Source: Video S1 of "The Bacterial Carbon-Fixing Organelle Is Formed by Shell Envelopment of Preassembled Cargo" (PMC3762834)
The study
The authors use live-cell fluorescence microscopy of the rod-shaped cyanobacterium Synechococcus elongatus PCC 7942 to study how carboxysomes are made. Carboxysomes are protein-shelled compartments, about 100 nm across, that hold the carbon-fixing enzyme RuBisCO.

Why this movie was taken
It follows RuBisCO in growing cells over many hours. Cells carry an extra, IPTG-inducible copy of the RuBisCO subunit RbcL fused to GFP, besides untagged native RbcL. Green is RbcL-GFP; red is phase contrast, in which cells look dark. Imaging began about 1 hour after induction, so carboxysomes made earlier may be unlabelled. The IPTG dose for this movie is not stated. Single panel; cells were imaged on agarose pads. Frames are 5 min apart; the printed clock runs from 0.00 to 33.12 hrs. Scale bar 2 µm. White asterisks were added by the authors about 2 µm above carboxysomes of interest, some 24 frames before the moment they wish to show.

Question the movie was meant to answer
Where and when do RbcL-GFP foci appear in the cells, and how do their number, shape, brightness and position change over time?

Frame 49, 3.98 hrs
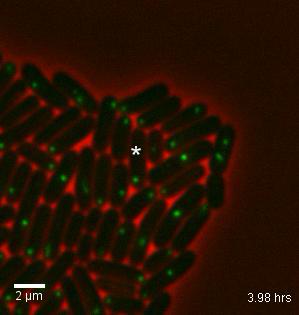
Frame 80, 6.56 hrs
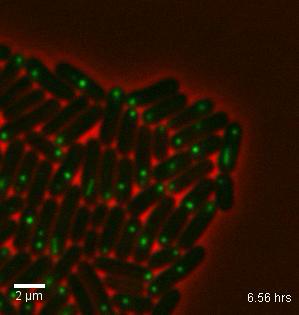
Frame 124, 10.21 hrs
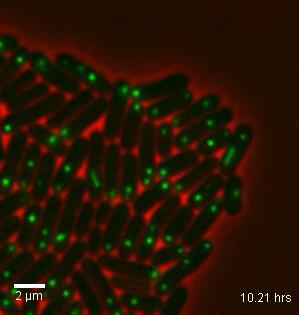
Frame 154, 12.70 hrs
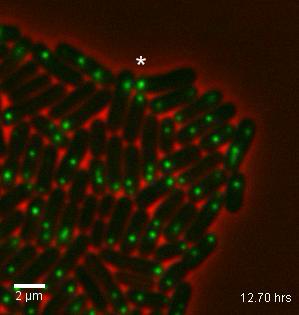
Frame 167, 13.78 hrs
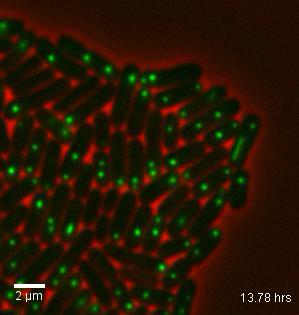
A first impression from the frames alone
Fast bud-like event: a focus elongates, then a dim spot stands 1.3 µm away within about 20 min. Seen: a single bright focus elongates at about 9.4 h, a dim blur lies about 0.7 µm away at 9.5 h, and a separate faint spot about 1.3 µm away at 9.6 h stays there. The parent persists. Inference: a small cargo packet leaves an existing carboxysome, so assembly can be seeded by a parent. An unlabelled older carboxysome or a passing body is not excluded, because dim bodies roam elsewhere in this movie and no thread is resolved.

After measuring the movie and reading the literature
A new carboxysome leaves an old one
In one cyanobacterium a faint new carboxysome seed separates from a bright older carboxysome, moves about 1.3 µm towards the far end of the cell in about 15 minutes and slowly brightens; the authors marked this event themselves and report such births as a main result, and the movie cannot show whether the seed is made of the older one's material.

What cannot be tested comes first. The reader infers that a packet of cargo leaves an existing carboxysome. That needs photoconversion or a measurable drop in the parent. The parent's integrated signal did not drop (4993±74 before, 5064±123 after), but 27 neighbouring foci changed by factors of 0.83 to 1.41 over the same windows, so a loss the size of the daughter, about 17% of the parent, would have been invisible. The parent's signal also drifted before any seed was seen. Cargo transfer is neither shown nor excluded.

What is seen is clear, in one event. In a short cell near the colony edge a second RbcL-GFP source is resolved 0.36 µm from a bright focus at frame 114, then at 0.56, 0.68 and 1.30 µm in the next three frames. The track starts at the parent's edge. The site where the seed stops was dark in all 28 earlier frames measured. The seed stays and brightens from about 28 to 54 grey levels by frame 144, while the parent persists. None of 27 other foci shares the parent's brief broadening, so it is not a field-wide focus shift. The reported elongation is weak by axis ratio alone and rests on the two-source fit.

A dim body at a parent appears in 3 of 3 marked non-bar events of this movie and in 1 of 2 other movies, Video S2. Only this event is both fast and long-range.

Some signal speaks for a passing body: a weak component on the opposite side of the parent in frames 104-108 and haze in frames 99-109, though a ring test puts it at 3.4 SD or less. In Video S2 a bulge moves about 120 degrees around the mother before release; the f161 event shows no such sweep. So a seed that slides over the mother's surface is possible but clear in only 1 of 3 births tested.

The finding is not new. The asterisk is the authors' own mark for this division. The paper describes the asymmetric mother and the dimmer daughter that emerges, citing this movie, and shows it as montages, kymographs and intensity pairs in Figure 1, growth curves and two-colour births in Figure 3, ambiguous mother signal in Figure 5B and fast young carboxysomes in Figure S2. It states that templated and de novo seeds cannot be told apart and draws both in Figure 6. A review repeats that carboxysomes bud. One possibly close paper could not be opened. This is a confirmed, ordinary example of a published result.

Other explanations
1) A dim pre-existing body passes the parent and is seen only on leaving. For: weak rear component f104-108, haze f99-109, parent broadened f110-112, then exit at f114. Against: no compact body of the daughter's brightness elsewhere in the cell in f86-103; in the paper only 2 of 106 new carboxysomes lacked a visible mother. About 15%. 2) Seed assembled elsewhere and captured on the parent's shell (Figure 6E): not separable here; inside the 80%. 3) Older unlabelled carboxysome slowly loading GFP: imaging began about 1 h after induction and the paper concedes unlabelled carboxysomes; against, it is first resolved at the parent's edge, not at its final site. About 5%, overlapping with 1. 4) Focus, drift or compression artefact: 0 of 27 other foci share the broadening and the spot lasts to at least f144. Under 2%.

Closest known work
PMC3762834 (opened): same movie, same event, same reading; what is left is only this event's numbers. PMC8262871 (review, passages opened): says carboxysomes in living cells reversibly grow, shrink, fuse and bud, and cites Chen 2013; no new event there. PMC6635877 (passages opened): cites Chen 2013 for biogenesis and tracks mobility; no births in the passages read. PMC8406218 (passages opened): only reference entries returned. PMC6328274 (not opened, abstract): McdA/McdB positioning, a possible driver of the run. PMC7202890 (Life cycle of a cyanobacterial carboxysome): not in the open collection, so a possibly close paper is unread.

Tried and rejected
Parent signal loss at release: none detected, and the test lacks the power to see 17%. The parent's fitted volume also drifted down from about 5700 (f85-95) to about 4850 (f100-109) before any seed was visible, and rose to about 5600 by f126-129, so no step can be tied to release. Axis ratio as proof of elongation: rejected. Two-source fits of event f161 before frame 161 locked onto a neighbouring focus and were discarded. The Video S2 profile search also picked up neighbouring foci at 0.8-0.9 and 1.4-1.6 µm before the birth, so its distances are approximate. Field-wide defocus: rejected.

